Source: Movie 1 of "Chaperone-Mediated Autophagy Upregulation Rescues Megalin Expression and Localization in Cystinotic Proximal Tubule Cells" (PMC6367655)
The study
Cystinosis is a lysosomal storage disorder caused by defects in CTNS, the gene for the lysosomal cystine transporter cystinosin. The authors made a CTNS-knockout line from HK-2 cells, a human proximal tubule cell line, by CRISPR-Cas9, and compare vesicle trafficking in wild-type cells, knockout cells, and knockout cells given QX77, a small-molecule enhancer of chaperone-mediated autophagy.

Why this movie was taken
It is the wild-type, untreated member of a set of three. Live HK-2 cells were transfected with GFP-Rab11, used as a reporter of recycling endosome trafficking, and imaged 48 h later by pseudo-TIRF microscopy (100x objective), which favours signal near the glass-facing cell surface. Single panel, greyscale; bright signal is GFP-Rab11. 61 frames over 60 s, so about 1 s apart, with a clock printed in the frames; 200 ms exposure, playback 7 fps. No scale bar is visible and pixel size is not given.

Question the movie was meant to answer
How are GFP-Rab11-positive vesicles distributed in a wild-type cell, and how, if at all, do they move over one minute?

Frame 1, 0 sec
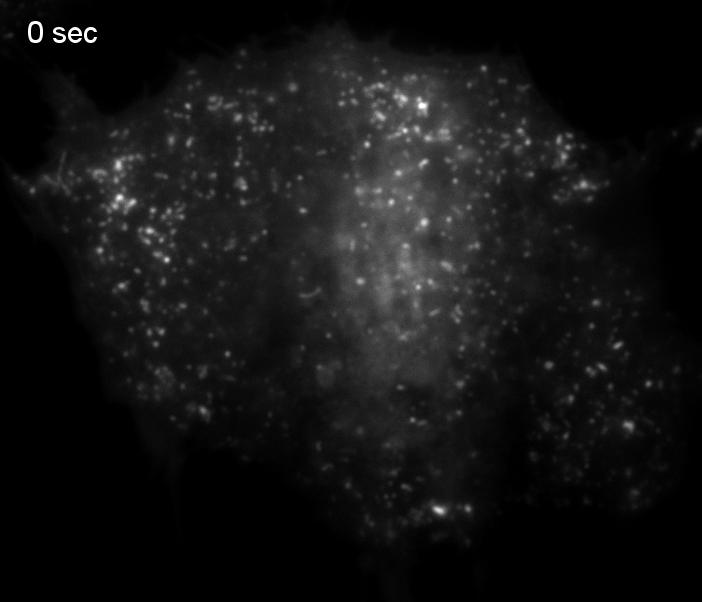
This flattened HK-2 proximal tubule cell carries a dispersed pool of GFP-Rab11 recycling endosomes. From other work, Rab11 in its GTP-bound form sits on these membranes and recruits effectors, such as FIP proteins and myosin V. These, together with microtubule motors, carry internalised receptors back to the plasma membrane. In proximal tubule, that return route helps keep megalin at the surface for protein reabsorption. Cystinosin exports cystine from lysosomes, a different compartment, so the study asks whether losing it also disturbs this traffic; this wild-type cell sets the baseline.

Hundreds of Rab11-positive structures lie near the glass-facing membrane, mostly separate puncta, with denser groups toward the margins, where carriers may be gathering close to the surface or held on cortical actin. A few carriers are short rods or curved threads, such as the one left of the cell centre, consistent with the tubules recycling endosomes are known to form, although closely spaced vesicles could look similar. The central haze is probably cytosolic GFP-Rab11 plus deeper, perhaps perinuclear, endosomes out of focus. The brightest spots could be large endosomes or unresolved clusters, and overexpression may enlarge the pool. One frame cannot say which carriers are moving, docked or fusing; the following seconds must show that.

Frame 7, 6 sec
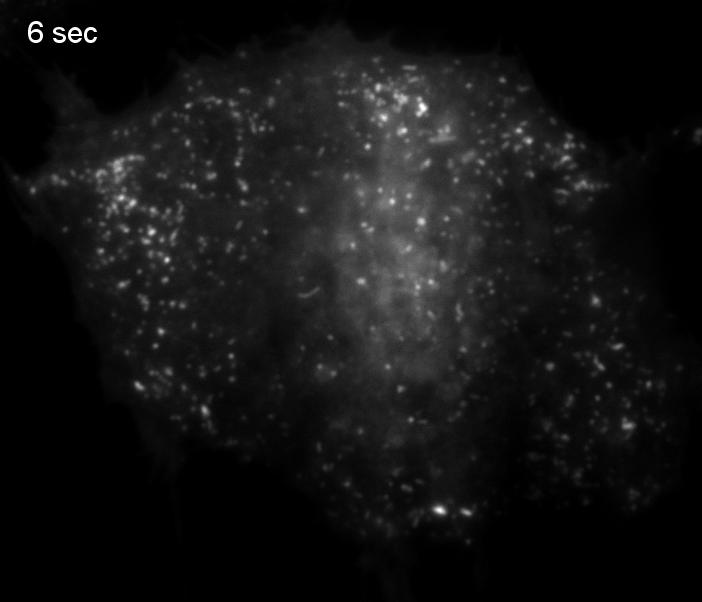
The cell runs two Rab11 populations at once: carriers that hold position and carriers that relocate within seconds. The bright pair at the lower margin and several central endosomes stay put for six seconds, as if tethered, perhaps on cortical actin through myosin V. In the crowded group beside the left-hand protrusion, by contrast, puncta regroup from second to second, and the upright thread at the protrusion's base, steady through 3 s, is gone by 4 s, having moved, broken up or left the focal plane.

In the upper left, members of an arc rearrange, while the brightest carriers in a neighbouring column barely move. The column could mark docking sites or a shared cytoskeletal filament, but nothing travels along it and no filament is labelled. The curved thread left of centre stays one continuous piece while its bend smooths, which favours a real tubule over neighbouring vesicles. The overall distribution barely changes, so local exchange dominates over net transport. Spots that vanish could have fused or moved deeper; one-second sampling cannot separate these.

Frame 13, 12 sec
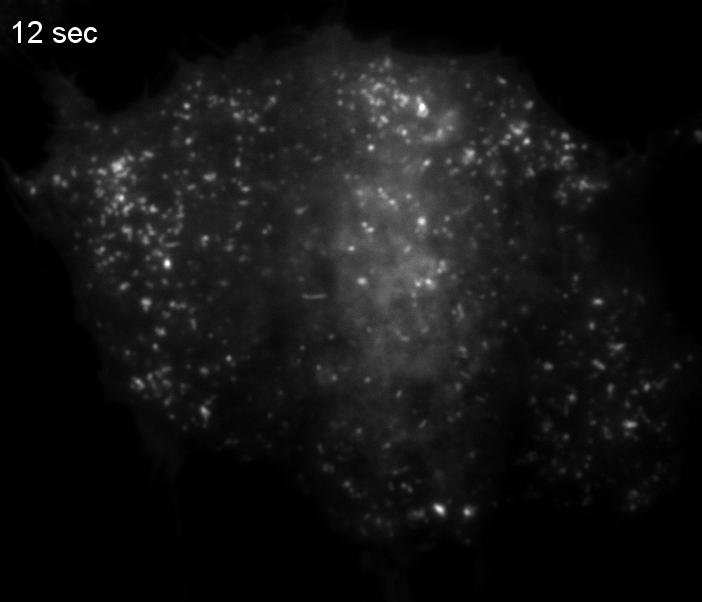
Carriers near the upper margin make the first clear runs while the rest of the cell keeps its recycling endosomes spread out. A short rod, still at 5–7 s, slides along the margin by about twice its length from 8 to 10 s and is then lost. Just inside it, a bright carrier appears as a streak at 10 s and shifts the opposite way by 11 s; a dimmer spot farther along at 12 s may be the same carrier. Opposite directions in one strip suggest motors on filaments running beside the margin, though none is labelled.

Beneath the upper margin, a dim group of Rab11-positive membrane condenses at about 9 s into a bright, curved focus that persists. In the left-hand group, one endosome brightens from about 8 s and stays bright. Either could be clustering, fusion, or membrane rising toward the glass.

The left-of-centre thread straightens abruptly at 12 s, still in one piece, as a flexible tubule would. The smaller of the lower-margin pair fades around 9–10 s and returns in place, so it was probably bobbing in depth: my earlier "stay put" holds only sideways. The upper-left column holds position.

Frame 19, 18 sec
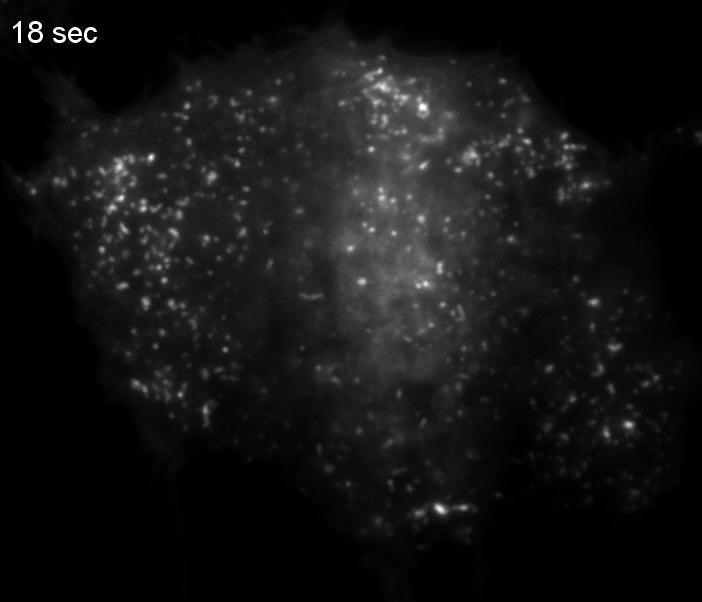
The recycling endosomes near the upper margin switch briefly from round to elongated forms while the cell-wide spread holds. A bright carrier stops at the outer edge of that group at 13 s, probably the one that ran along the margin at 10–12 s, and stays there as if captured. At 18 s several neighbours become short streaks, many slanting the same way. Central endosomes stay sharp, so the cell did not simply shift. Motors may be drawing membrane into tubules along shared tracks, or vesicles may be running fast enough to smear within the 200 ms exposure.

At the lower margin, the smaller endosome of the pair stretches toward its partner by 17–18 s, nearly bridging the gap, which could be tubulation, contact or an intervening carrier. Right of centre, a small thread changes from rod to forked to hooked, while the left-of-centre tubule bends slightly again, so its straightening was reversible flexing.

The bright endosome in the left-hand group stretches and dims at 14 s, is bright again by 16 s, then drops to about a third of its contrast at 17–18 s; without a spreading flash, fusion is unproven.

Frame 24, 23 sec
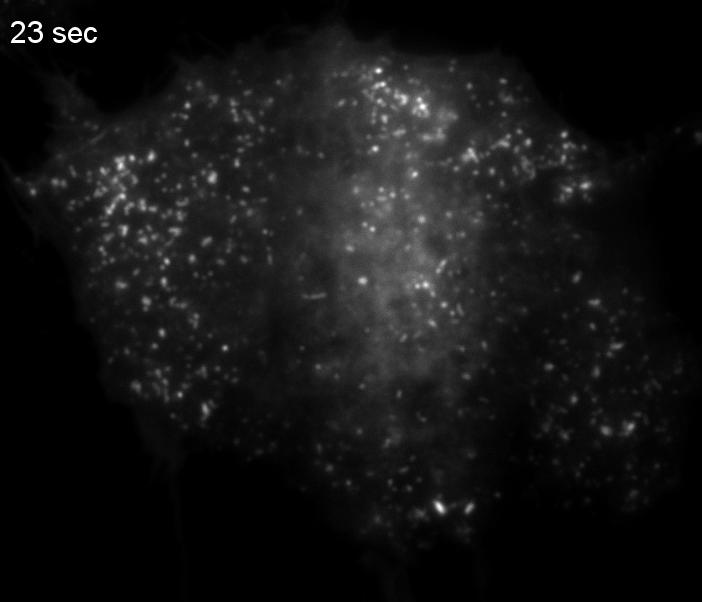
The upper-margin recycling endosomes return from elongated forms to mostly round puncta. The slanting streaks have largely given way by 19–20 s, so that state lasted only a second or two, and the bright carrier at the group's outer tip, blurred into the streaks at 18 s, is a compact punctum again in the same place. Short-lived tubules could have retracted or been cut, or carriers that ran briefly could have stopped; the frames do not separate these. A second bright carrier, on that group's inner side, loosens into a small cluster over 20–23 s, so it may have been several endosomes packed together.

Between this group and the centre, one carrier stretches by 20 s, then rounds up slightly closer to the centre at 21 s and stays, as in a brief motor pull followed by re-tethering. The faded left-hand endosome is bright again in place at 19–20 s, which favours a dip in depth over fusion, then dims gradually.

At the lower margin, the link between the paired endosomes is gone by 22–23 s, so no lasting merger occurred. Right of centre, a short rod lengthens and tilts from 21 s, while the small hooked thread separates into a rod and a fainter bar. The cell-wide distribution still holds.

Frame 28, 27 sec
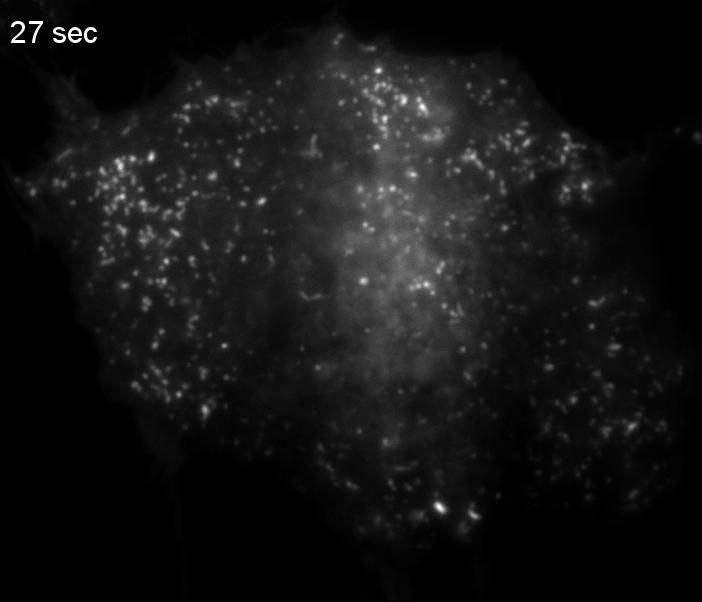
Carriers in this cell make short directed runs, and a recycling tubule comes into view. Between the upper-margin group and the left-hand population, where only dim puncta lay, a faint hooked shape at 26 s becomes a sharp thread by 27 s. Its arm hangs toward the cell interior at 26 s but stands on the opposite side of the puncta at 27 s. The tubule was therefore probably moving as it entered the near-glass layer, though rapid extension from a local endosome is possible. The puncta at its foot were already there at 24 s, so an apparent branch is probably neighbouring endosomes.

At the base of the left-hand protrusion, a slender rod shifts outward by more than its own length over 23–26 s, then slows, consistent with motor-driven delivery toward the margin. Nearer the centre, a carrier appears as a streak at 25 s, then is a compact, bright punctum from 26 s, consistent with a run that ended in arrest.

The left-of-centre tubule curls up at one end without breaking. At the lower margin, the smaller endosome pivots and shifts slightly from 26 s while its partner holds, suggesting a loose tether. The overall distribution is unchanged.

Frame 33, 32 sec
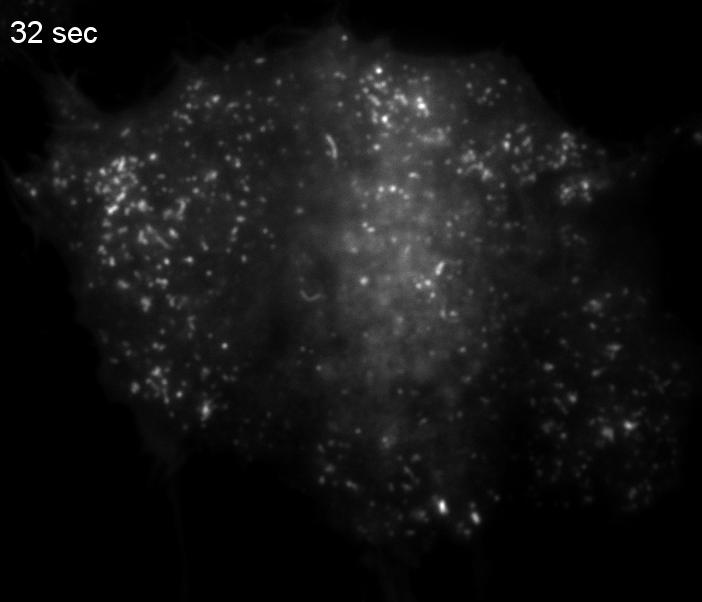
A recycling tubule travels through the near-glass layer and then stops. The new thread between the upper-margin group and the left-hand population leaves the puncta at its foot behind by 28–29 s, which confirms that they were neighbours rather than a branch. It arches over at 29 s, stands up again by 30 s nearer the upper-margin group, having shifted by most of its own length in three seconds, and holds there through 32 s. Microtubule motors pulling on one part of a flexible tubule would explain the bending and shift, and a tether or stalled motor the stop.

The left-of-centre tubule only flexes in place, so tubular shape alone does not predict transport. The bright carrier between the left-hand population and the centre, the one I called arrested, elongates at 28 s and is lost by 29 s, so it held for only about two seconds; renewed movement, sinking and fusion all remain possible.

Right of the upper-margin group, a bent thread at 28–31 s gives way to clustered puncta at 32 s, through fission or rearrangement of adjacent vesicles. The cell-wide spread persists.

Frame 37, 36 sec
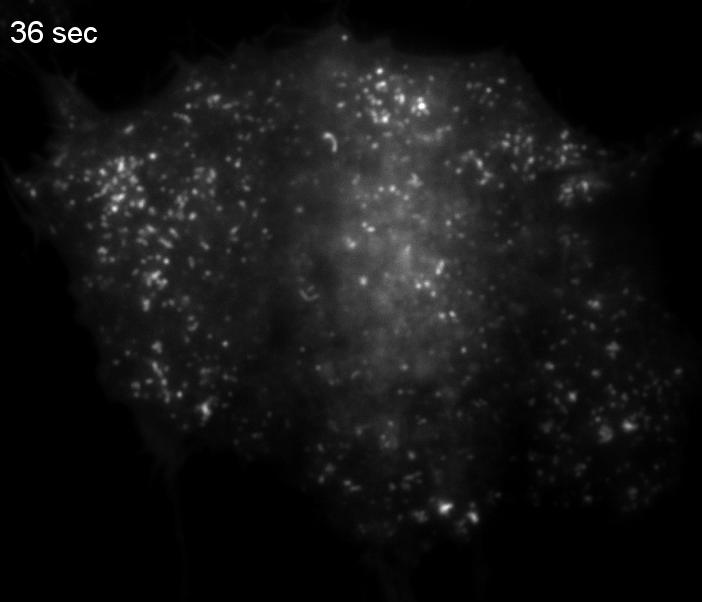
One recycling tubule is now held at one end and bent at the other. The thread between the upper-margin group and the left-hand population keeps its lower end almost fixed while its free end curls from 34 s into a cane-like hook by 36 s. A basal tether with a motor pulling the tip would explain this, though thermal bending could too; the stop I described applies only to its base.

The left-of-centre tubule gains a short second segment on its inner side at 35–36 s, either a fold, a branch or another carrier beside it.

In the lower left-hand population, a carrier visible at 33 s moves inward over three seconds and packs against near-stationary endosomes, forming a bright cluster by 36 s. This suggests short-range transport and docking; fusion is unresolved. Near the centre, an endosome brightens gradually from 33 s and persists, probably rising toward the glass. The overall spread is unchanged.

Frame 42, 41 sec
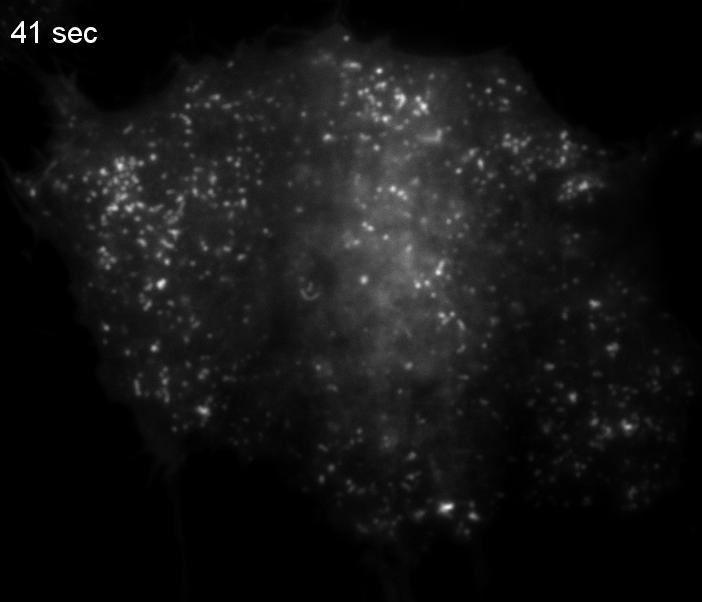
The hooked recycling tubule between the upper-margin group and the left-hand population collapses into a compact endosome. It keeps its cane shape through 37 s, shortens at 38 s, and by 39 s is a punctum of about half its former length that holds through 41 s. The tubule may have lost motor tension and retracted, been cut, or turned end-on. The surviving punctum lies near the former hook tip, not the lower end, which weakens my basal-tether reading.

Along the upper margin, a carrier brightens at 39 s, is a short rod by 40 s and moves toward the upper-margin group through 41 s, its long axis along its path, as expected of a tubular carrier pulled by motors.

In the left-hand population, a loose cluster gives way to one bright focus from 39 s, through tighter packing, fusion or rising membrane. Closer to the centre, a slanting thread straightens at 38–40 s and is kinked at its lower end by 41 s. At the lower margin, the larger endosome, nearly still until about 31 s, has turned and shifted by almost its own width, so its hold is loose too. The left-of-centre tubule keeps flexing in place, and the cell-wide spread holds.

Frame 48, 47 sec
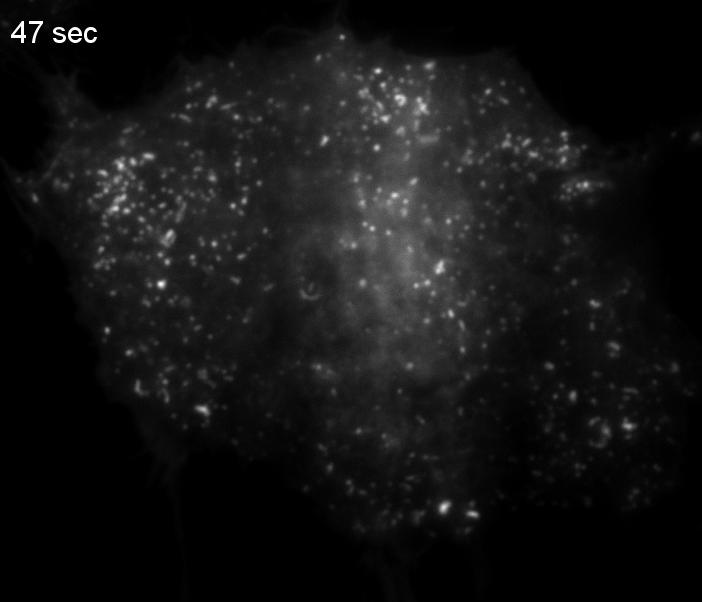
A tubular carrier makes a long directed run past the upper-margin recycling endosomes, while most others stay in their neighbourhoods. The short rod seen at 40–41 s slides along the group's outer side, passing the bright punctum held at its outer tip at 43 s, and reaches the far side by 45–46 s, several times its own length from where it started. At 47 s it is short, bright and nearly still. Only one such rod is visible at each step and it keeps one heading, so it is probably one carrier, moved by microtubule motors, although one-second gaps leave identity inferred. It does not join the held punctum.

The punctum left by the collapsed hooked tubule becomes oblong and turns by 46–47 s without clearly lengthening, so the tubule has not re-formed.

Near the centre, neighbouring endosomes briefly form one bright bar at 46 s and look beaded again at 47 s, so close contact or brief stretching fits better than lasting fusion. Along the edge of the left-hand protrusion, a slanted thread is present from 43 s. The left-of-centre tubule keeps its inner segment throughout, so that is more likely a branch or attached carrier than a passing vesicle. The cell-wide spread holds.

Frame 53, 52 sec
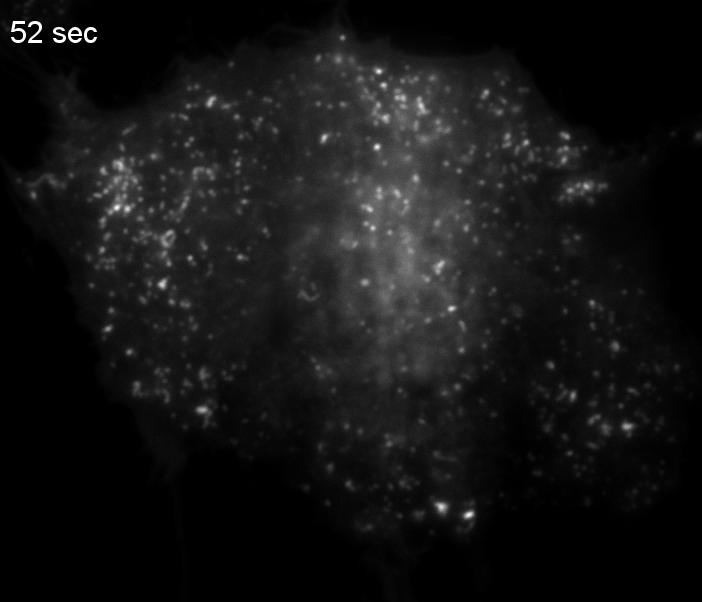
Recycling membrane in the left-hand population lengthens into threads and closes a ring, while neighbouring carriers hold position. On that population's inner side, the slanting short thread already there at 47 s breaks up or bends at 48–49 s, then lines up with adjacent puncta as a longer, curved, partly beaded line by 50 s and a more upright row by 52 s. Just below it, two curved carriers join into a small ring by 47–48 s that persists; it could be the limiting membrane of a large endosome or a looped tubule. At the base of the left-hand protrusion, the slanted edge thread swings down from 48 s and by 51–52 s meets a cluster of puncta in one wavy line, by contact or overlap.

The rod that ran along the upper margin is lost by 48 s, having fused, sunk or dispersed. The short carrier between the upper-margin group and the left-hand population only rocks in place. At the lower margin, the larger endosome is back near its starting place by 50 s, as an elastic tether would allow, and the smaller one brightens and edges toward it without merging. The left-of-centre tubule stays in place, and the cell-wide spread holds.

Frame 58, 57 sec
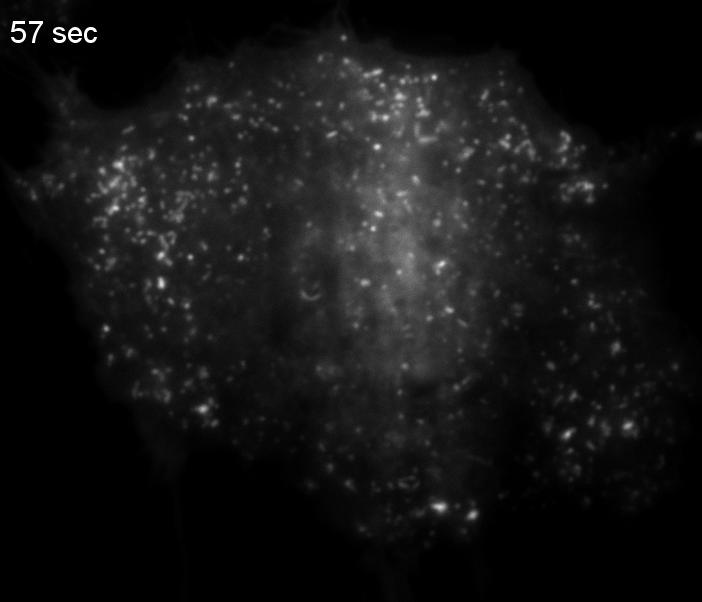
The carrier left by the collapsed tubule stretches out again. Between the upper-margin group and the left-hand population, the short carrier becomes a thread of nearly twice its length at 53–54 s, shifted toward the upper-margin group, then shortens by 56 s and stays there. A motor pull against a loose tether would explain this, though a second carrier arriving, or the tubule tilting flat, could too.

At the inner edge of the upper-margin group, a bar-like structure seen in earlier frames grows sharper, and a short upright carrier beside its end lines up with it from 54 s, making a hook through 57 s. This could be one bent tubule or two carriers touching. Farther out, the carrier held at the group's tip since 13 s elongates into a short bar from 55 s without leaving.

The slanted left-hand thread persists through 57 s, favouring a tubule or tubule cluster over a passing row of vesicles, while the ring below it opens into a curved thread by 56 s, favouring a looped tubule. The wavy thread at the protrusion breaks into spots by about 55 s, so sustained extension toward the margin is not supported. A central endosome just below the hook stays fixed, and the cell-wide spread holds.

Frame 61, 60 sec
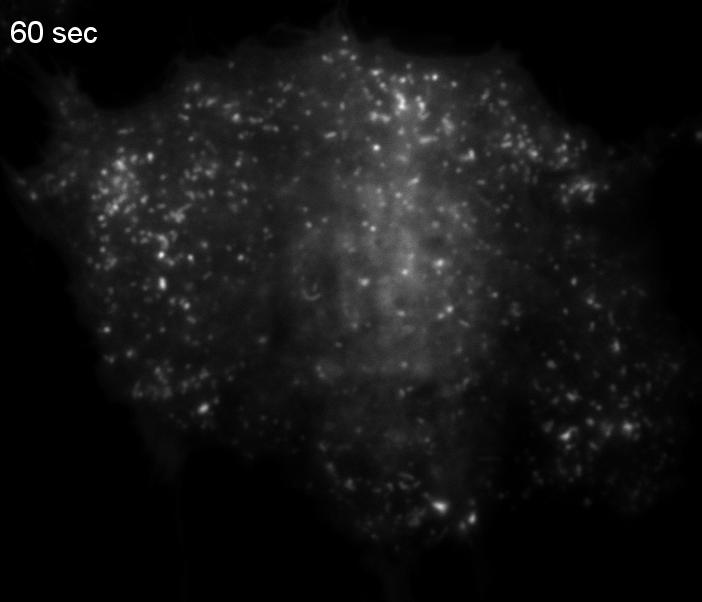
The hook at the inner edge of the upper-margin group comes apart into its two pieces. It opens at 58 s, the upright arm is only a faint slanting piece at 59 s, and the long-lived bar remains at 60 s. The arm may have moved off, retracted or tilted out of the near-glass layer. Because the bar outlasts it, two touching carriers now fit better than one hooked tubule.

Farther out in that group, loose puncta gather by 59–60 s into a bright, bent focus, through clustering, contact or rising membrane. Toward the right-hand margin, curved rows break into puncta from 58 s, which favours strung vesicles there. The smaller lower-margin endosome dims at 58 s, then is a slanted, elongated carrier, still unmerged. The short carrier between the upper-margin group and the left-hand population stays compact.

The fixed central endosome and left-of-centre tubule persist. Over this minute, the wild-type cell combines tethered endosomes with reshaping and a few longer runs, mostly beside the margin, while its dispersed distribution holds; surface delivery remains unproven.

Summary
Rab11 marks recycling endosomes which, from other work, use effectors such as FIPs and myosin V, together with microtubule motors, to return internalised receptors to the surface. This wild-type HK-2 cell keeps more than 400 resolvable GFP-Rab11 puncta dispersed near its glass-facing membrane throughout 0–60 s, with denser groups toward the margins. Within that stable pattern, some endosomes hold position, including ones near the centre and in an upper-left column, while a lower-margin pair shifts only locally and stays separate after nearly bridging at 17–18 s. Others cluster or change shape: upper-margin carriers elongate at 18 s and are mostly round by 19–20 s. A few run: one carrier appears to travel along the upper margin at 10–12 s and stop at the group's outer tip from 13 s; another moves outward at 23–26 s; and a rod slides past the whole upper-margin group at 40–46 s. A recycling tubule appears at 26–27 s, travels, stops by 30 s, compacts by 39 s and stretches again at 53–54 s. Probably, tethering to cortical actin alternates with brief motor-driven movement, as proposed for myosin Vb in HeLa cells (PMC2533098), but neither actin, microtubules nor motors are labelled.

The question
The movie answers the question partly. The distribution is clear: at 0, 18, 32, 47 and 60 s, Rab11-positive vesicles lie across the cell, denser near several margins, without net redistribution. Movement is mixed: about 31% of puncta keep a close match in place in every frame over ten seconds, against about 1% by chance, and about 3% over the whole minute. These are lower bounds on holding, because fading also breaks a match. Most other change is local shifting, reshaping or blinking, and long runs are few. Absolute speeds are unknown, because no scale is given and one-second gaps make crowded vesicles hard to follow. Spots that vanish may have fused or moved deeper, so delivery to the surface is not shown. One wild-type cell also cannot reveal any effect of losing cystinosin.

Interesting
1. One tubule left of centre persists for the whole minute, flexing in place and gaining an inner segment at 35–36 s. It could be an anchored sorting tubule. Persistence is fairly certain, anchoring is a guess. Co-imaging microtubules and actin, then depolymerising each, would test it.

2. A recycling tubule between the upper-margin group and the left-hand population compacts to about half its length by 39 s, stays short for some 14 seconds, then stretches again at 53–54 s and shortens by 56 s. This could be retraction and re-extension under changing motor load. I am fairly sure of the shape changes, less so that it is one carrier. Faster volumetric imaging would separate this from tilting or replacement.

3. Carriers run along the same upper-margin strip in both directions (8–10, 10–12 and 40–46 s), and one that stops there at 13 s is still in place at 60 s, having elongated at 55 s. The strip may combine microtubule tracks with a cortical capture site. The runs are fairly clear, though identity between frames is inferred; capture is a guess. Labelled microtubules, myosin V inhibition and a pH-sensitive receptor cargo would test transport, retention and fusion there.

